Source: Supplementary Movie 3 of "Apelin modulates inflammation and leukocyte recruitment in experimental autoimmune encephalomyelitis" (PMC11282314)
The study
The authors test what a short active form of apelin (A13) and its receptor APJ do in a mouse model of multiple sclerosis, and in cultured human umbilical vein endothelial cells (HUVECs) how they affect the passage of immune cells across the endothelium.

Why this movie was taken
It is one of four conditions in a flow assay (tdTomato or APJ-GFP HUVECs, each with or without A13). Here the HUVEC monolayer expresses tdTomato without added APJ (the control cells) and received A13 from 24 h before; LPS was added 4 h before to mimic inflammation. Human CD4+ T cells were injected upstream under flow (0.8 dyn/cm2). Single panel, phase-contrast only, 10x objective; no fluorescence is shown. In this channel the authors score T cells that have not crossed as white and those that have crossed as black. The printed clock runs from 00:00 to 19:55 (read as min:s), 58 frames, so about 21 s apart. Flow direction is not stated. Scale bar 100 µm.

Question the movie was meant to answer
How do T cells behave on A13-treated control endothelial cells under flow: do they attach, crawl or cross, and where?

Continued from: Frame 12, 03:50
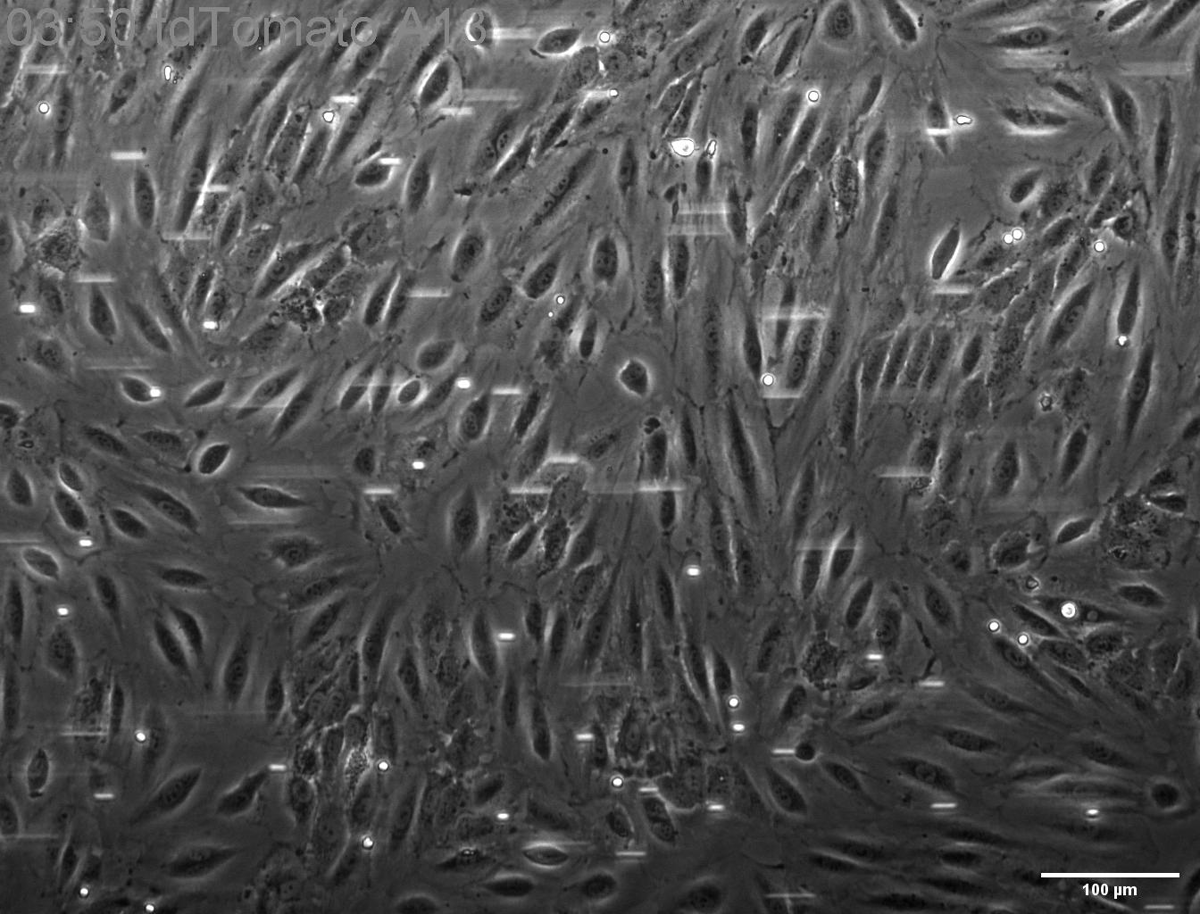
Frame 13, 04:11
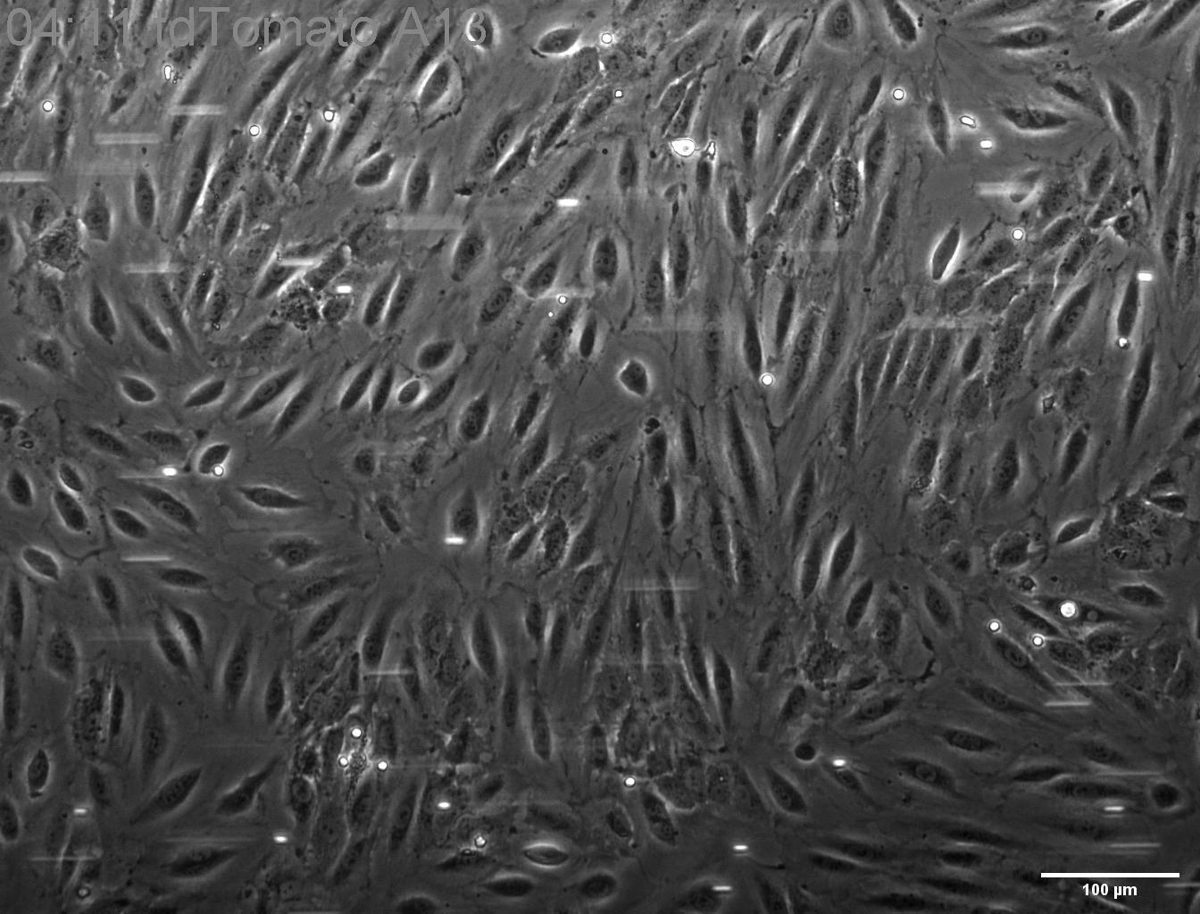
The endothelium is strengthening its hold on some slipping T cells while the traffic above thins. The rolling cell of the lower-right pair has gone only about 11 µm farther, so it has slowed from roughly 1 to 0.5 µm/s, while its former partner stays fixed. The T cell beside the small speck has also slowed, from about 0.3 to 0.1 µm/s. This probably reflects more integrin bonds sharing the drag, although weaker local flow could contribute.

Slowing is not universal: a T cell in the lower middle slid about 10 µm along the flow axis, and one of two touching cells in the upper right has gone. New round cells include one at the edge of a rounded endothelial cell and two near a retained cell on a granular endothelial patch. That cluster could reflect local stickiness or chance.

Fewer streaks and dashes suggest the bolus is waning. The two spread T cells on the right remain dim, and the lower one is now mainly dark inside its rim. That could be a T cell flattening on top or starting to cross; it has not stayed dark long enough to tell.

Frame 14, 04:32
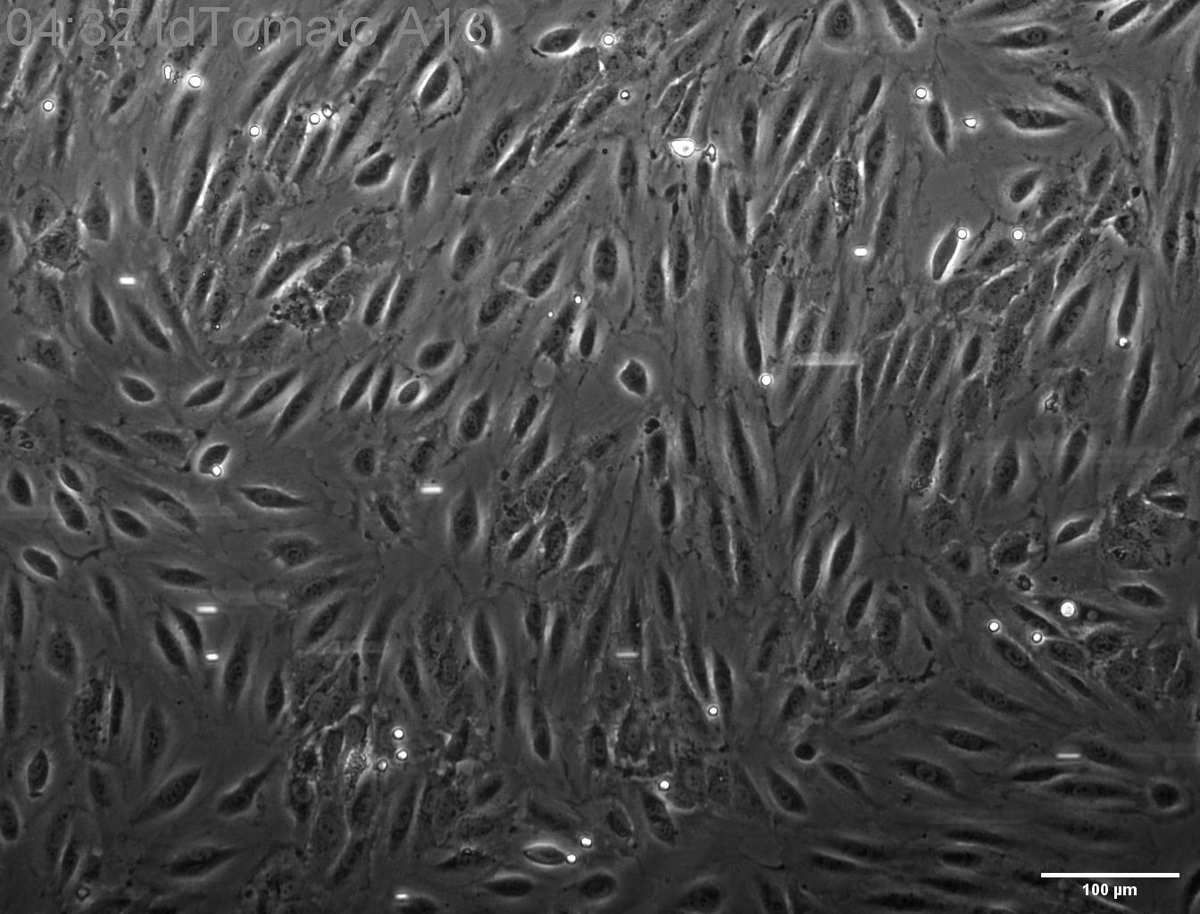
The endothelium's grip is diverging: some T cells lock down while others roll on, as delivery from the stream falls off. The rolling cell of the lower-right pair, slowing since 03:50, has now stopped, moving no more than about 2 µm. Its arrest supports integrin bonds strengthening until they bear the drag, although lower flow could help.

Grip can also loosen. The T cell beside the small speck slid about 10 µm (0.5 µm/s), so its slowing at 04:11 was temporary. The lower-middle cell and one in the upper right apparently moved about 24 and 16 µm the same way along the flow axis, again favouring slow rolling over independent crawling. On the granular patch one T cell held, while its two neighbours were displaced downstream or replaced.

Several new round cells have appeared despite far fewer streaks, so capture continues. Most held cells remain white and round. The two spread cells on the right are still dim and dark-rimmed, and the T cells beside the large debris and at the upper right are still irregular. Spreading has therefore lasted beyond a single frame, but crossing is not shown.

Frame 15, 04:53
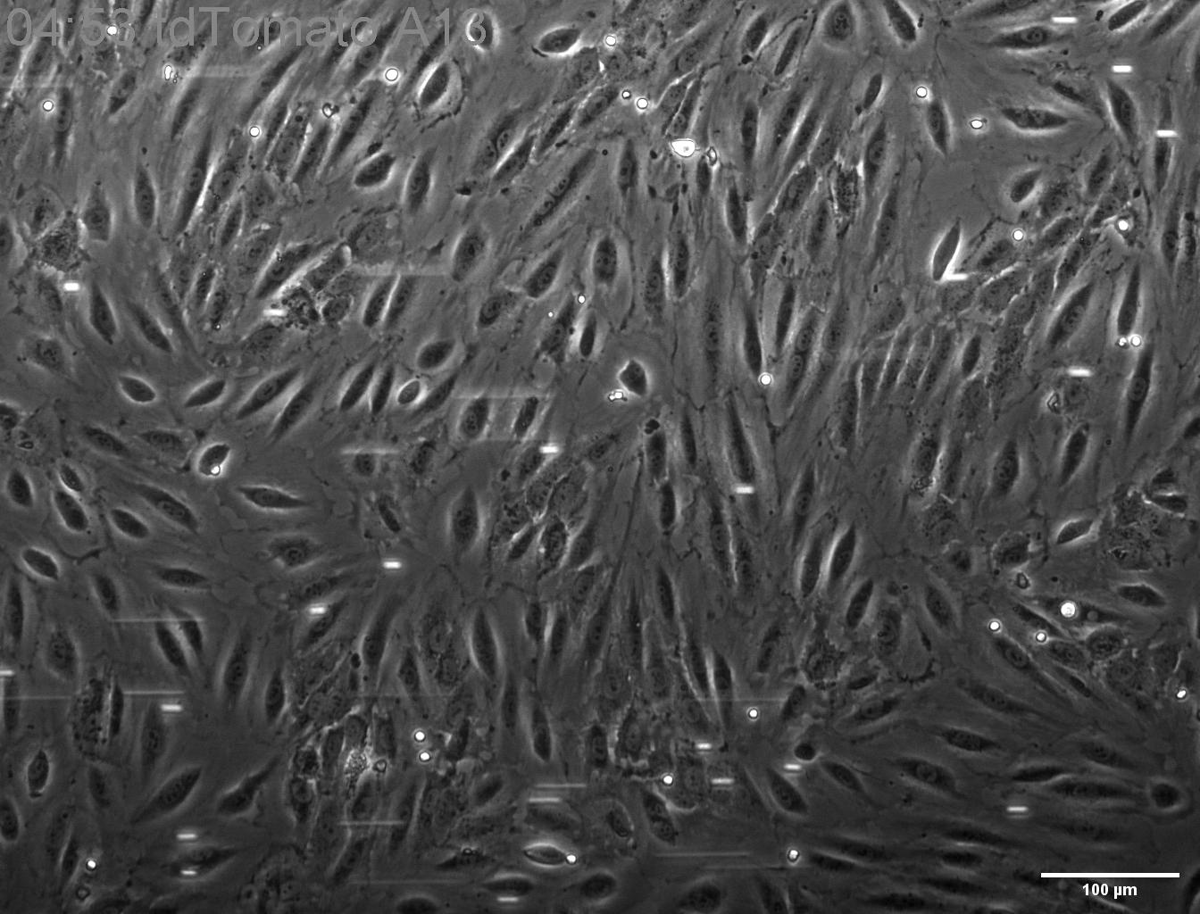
T-cell delivery to the endothelium has picked up again: about twice as many dashes and streaks pass as at 04:32, so supply probably comes in pulses rather than as one waning bolus.

The endothelium still holds a core of T cells under this traffic. At least eight, including both of the lower-right pair, stayed within about 3 µm, which fits firm integrin-mediated arrest. Others slipped: two neighbours downstream of the granular patch apparently moved about 16 µm together (0.8 µm/s), keeping their spacing, and the lower-middle cell probably went about 29 µm. The shared direction and speed favour slow rolling over crawling. A few round cells have gone, while new ones have appeared, including one touching an adherent body on the right.

The T cell held against the granular patch, already dimmer at 04:32, keeps a dark rim, so it is probably spreading as the two dim cells on the right have done. None of these shows a lasting switch to fully dark, and no T cell has clearly crossed.

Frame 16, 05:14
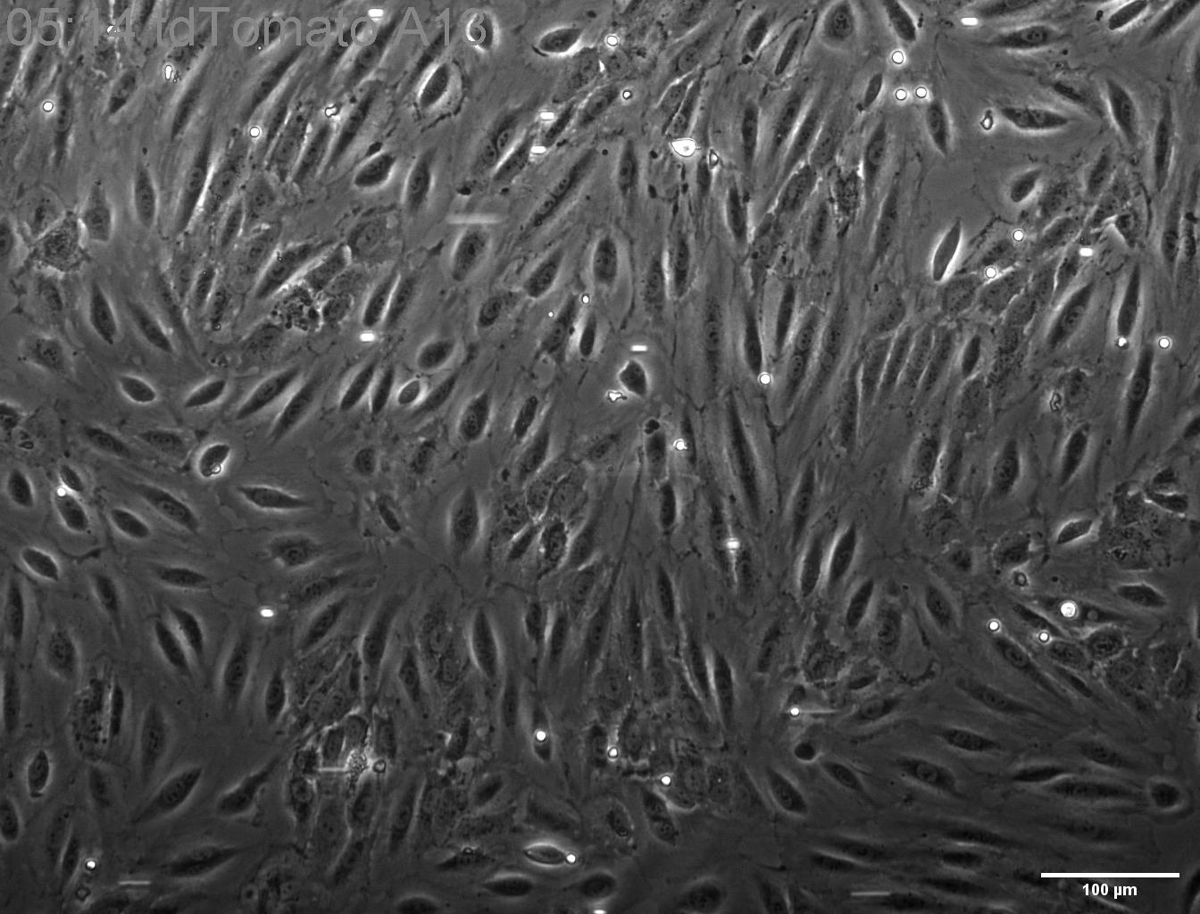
The endothelium keeps its core of arrested T cells while weakly bound ones roll away. At least ten, including the lower-right pair and the one held at the tip of a bright endothelial cell near the bottom, stayed within about 4 µm, as expected of integrin-mediated arrest. The touching pair on the right has split: one body held while the T cell beside it apparently moved about 20 µm downstream (1 µm/s). The lower-middle roller probably covered about 30 µm, still without arresting.

The two T cells downstream of the granular patch have left; two round cells lie 90–140 µm farther along the same paths, possibly the same cells rolling faster, or new arrivals. Capture continues, with two new cells near a held one at the upper right, and passing dashes have roughly halved, supporting pulsed delivery.

Some held T cells are now active. The elongated one at the upper right moved about 7 µm (0.3 µm/s) while changing outline, so it is probably crawling, although drag could contribute because it went downstream. The dark-rimmed cells on the right and against the granular patch have kept their spread form. No T cell has clearly crossed.

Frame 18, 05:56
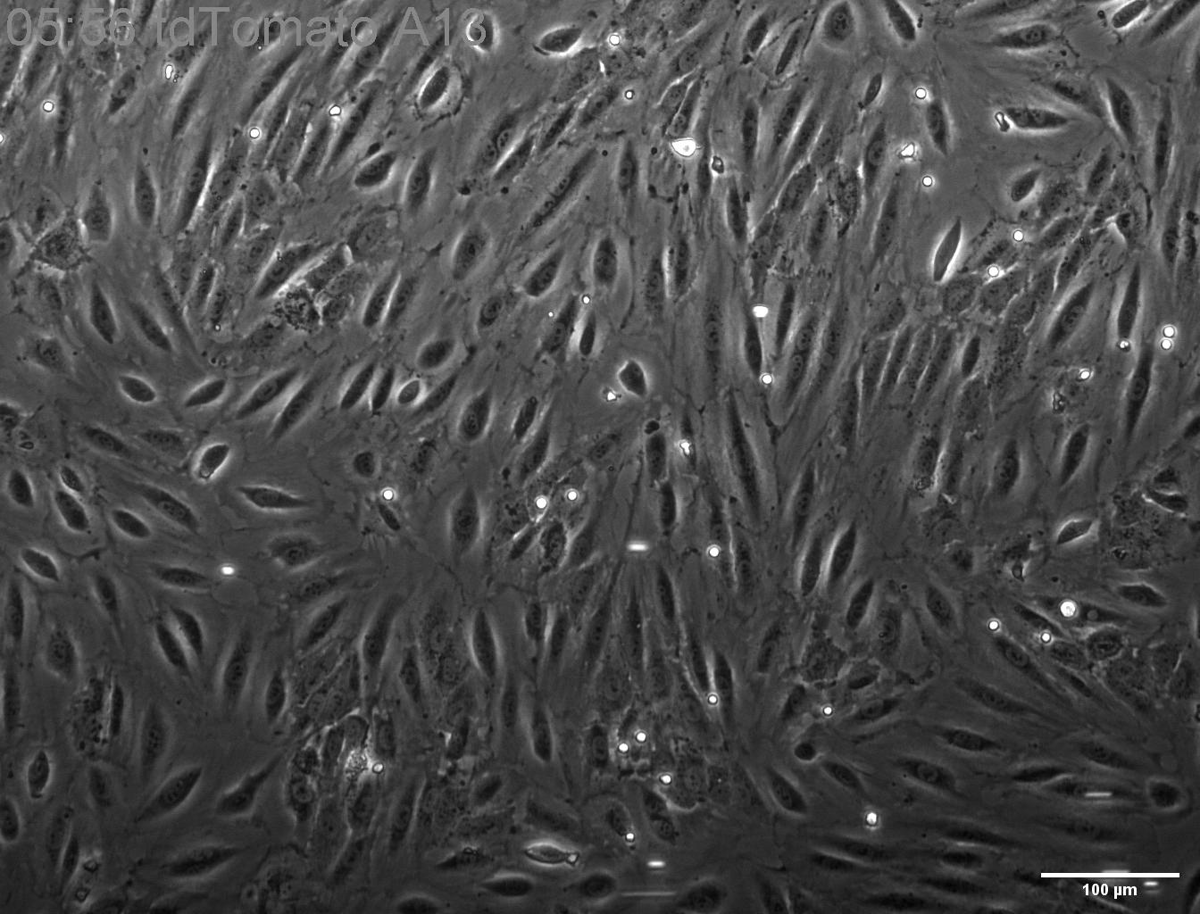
More arrested T cells are spreading. At the centre of the monolayer, one changed over 42 s from round to lobed while shifting only a few micrometres. The cell at the bright endothelial tip near the bottom was white and round at 05:35; it is now a smaller, lobed outline at the same site, so it has flattened in place, not detached. The T cell held beside the large debris since 02:47 is dim and dark-rimmed, with a changing outline. This fits actin-driven polarisation downstream of integrin engagement, the usual prelude to crawling.

Most other arrested cells, including the lower-right pair, held within about 3 µm. The lower-middle roller probably moved 36 µm per 21 s (1.7 µm/s) past a neighbour that slipped about 8 µm and then held, consistent with unequal adhesion.

New round cells lie on a granular central patch, and another touches a held cell at the right. Endothelial contacts look unchanged. No spread cell has turned fully dark, so no crossing is evident.

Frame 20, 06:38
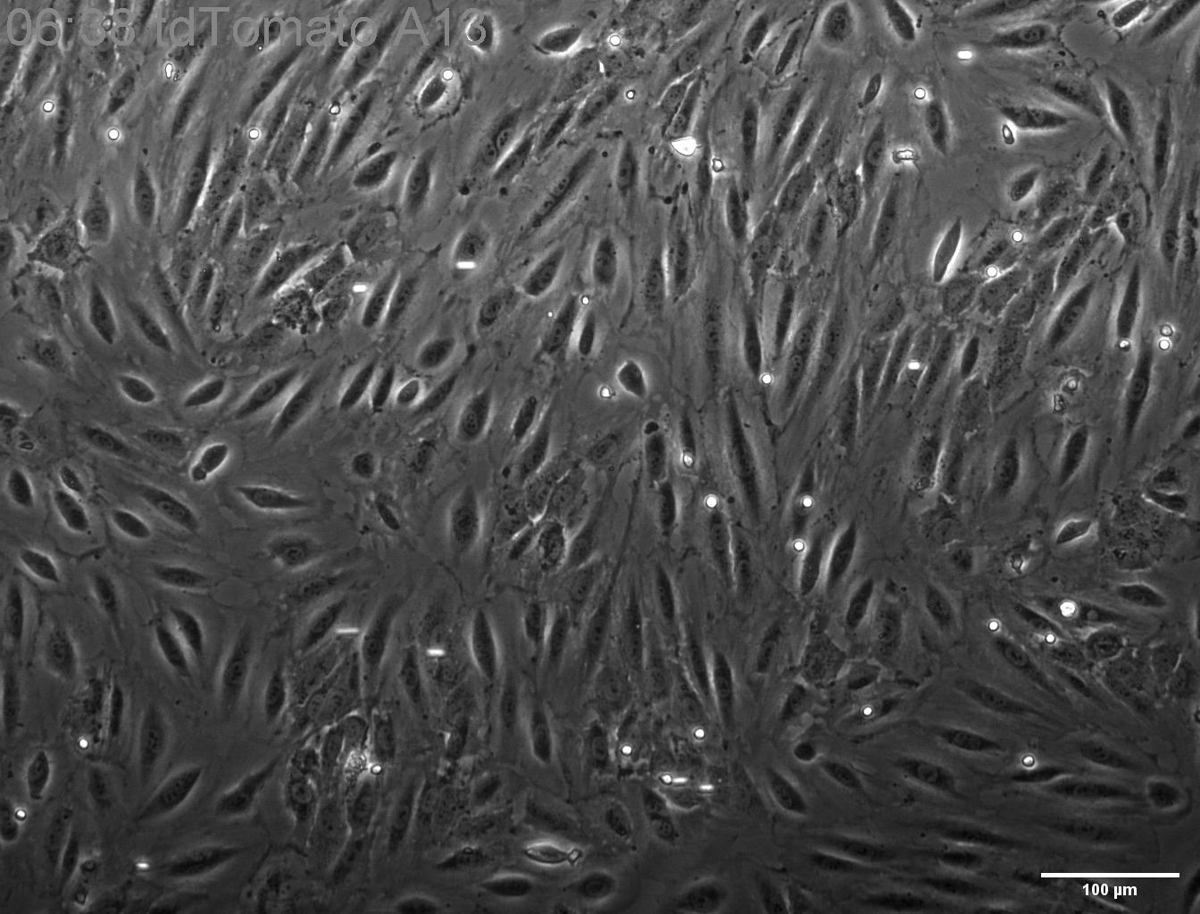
Some arrested T cells now appear to be crawling on the endothelium rather than only being dragged. The lobed cell at the centre drew out, dimmed, then rounded again about 9 µm along a spindle-shaped endothelial cell, nearly across the flow. At about 0.2 µm/s, this fits actin-driven migration and makes an attached fragment less likely. An irregular T cell beside an upper-right endothelial cell shifted similarly across the flow. Another, on a granular patch at the right, moved about 10 µm upstream while fading to a ring; it was a bright T cell there at 05:56, so debris is unlikely. CD4 T cells on HUVECs are known to migrate upstream through LFA-1 on ICAM-1 (PMC6527389).

Rounded cells still depend on adhesion strength. On the lower granular patch, two held while a third rolled about 37 µm, then only 5 µm, probably being captured. A cell to their right slipped 3 µm, then 25 µm, so its grip loosened.

The dimming probably reflects spreading; no T cell is convincingly dark beneath the endothelium, so crossing remains unproven.

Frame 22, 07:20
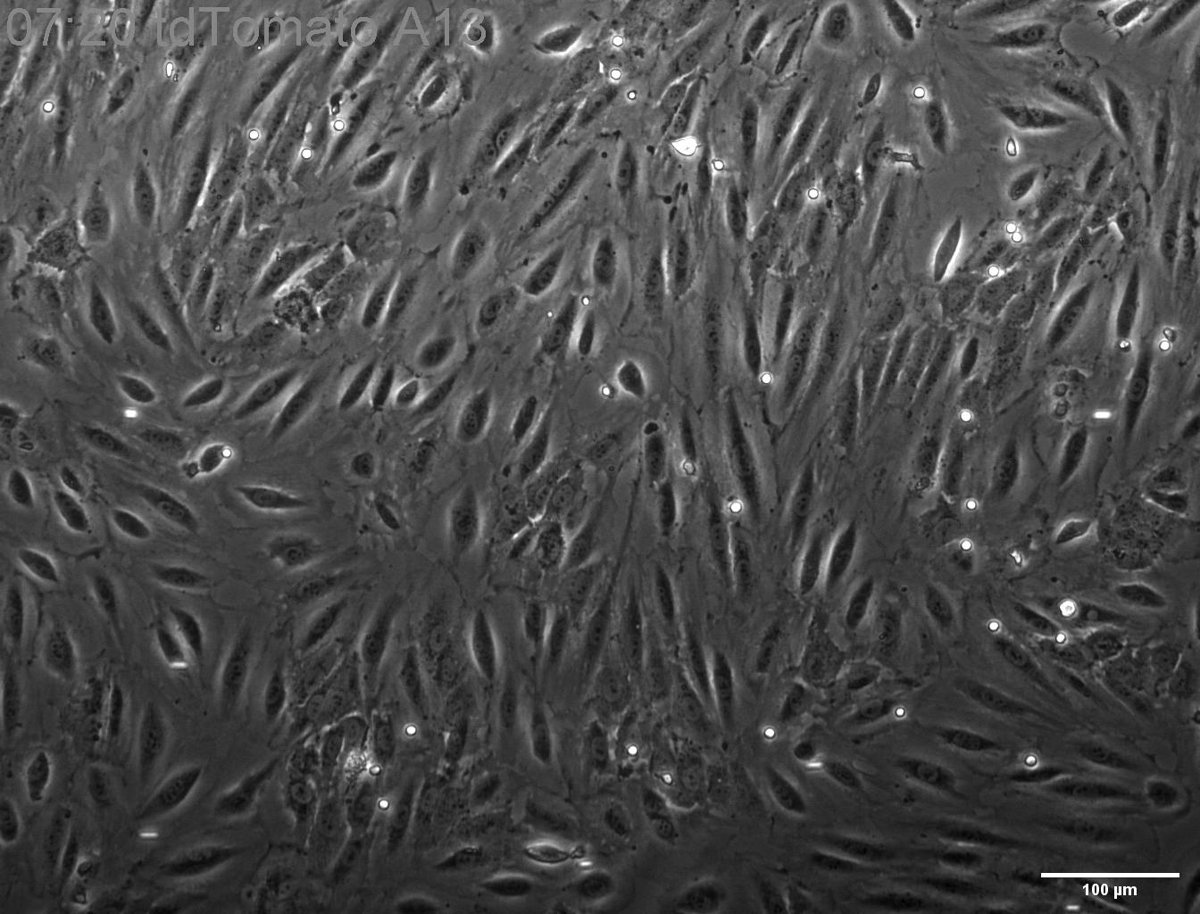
Two processes now run side by side on the endothelium: weakly held T cells roll on, while some arrested cells flatten. In the lower-right quarter, two round T cells each travelled about 120 µm along separate, parallel paths (roughly 3 µm/s), and both were seen part-way along at 06:59. Rolling on short-lived bonds is more likely than crawling at that speed. A neighbour near the centre slid about 17 µm, then stopped within 1 µm, probably as integrins locked on. Several others stayed fixed, so adhesion still differs from cell to cell.

The spreading central cell dimmed again and moved about 6 µm farther across the flow, and the irregular upper-right cell went about 10 µm the same way, strengthening the case for crawling.

Near the right edge of the monolayer, the upper of two touching T cells has shrunk to a small bright cap against a grey body, a possible start of crossing. On the granular patch nearby, two bodies are now dark-rimmed, one having also shifted about 8 µm upstream; flattening on the luminal surface could explain both.

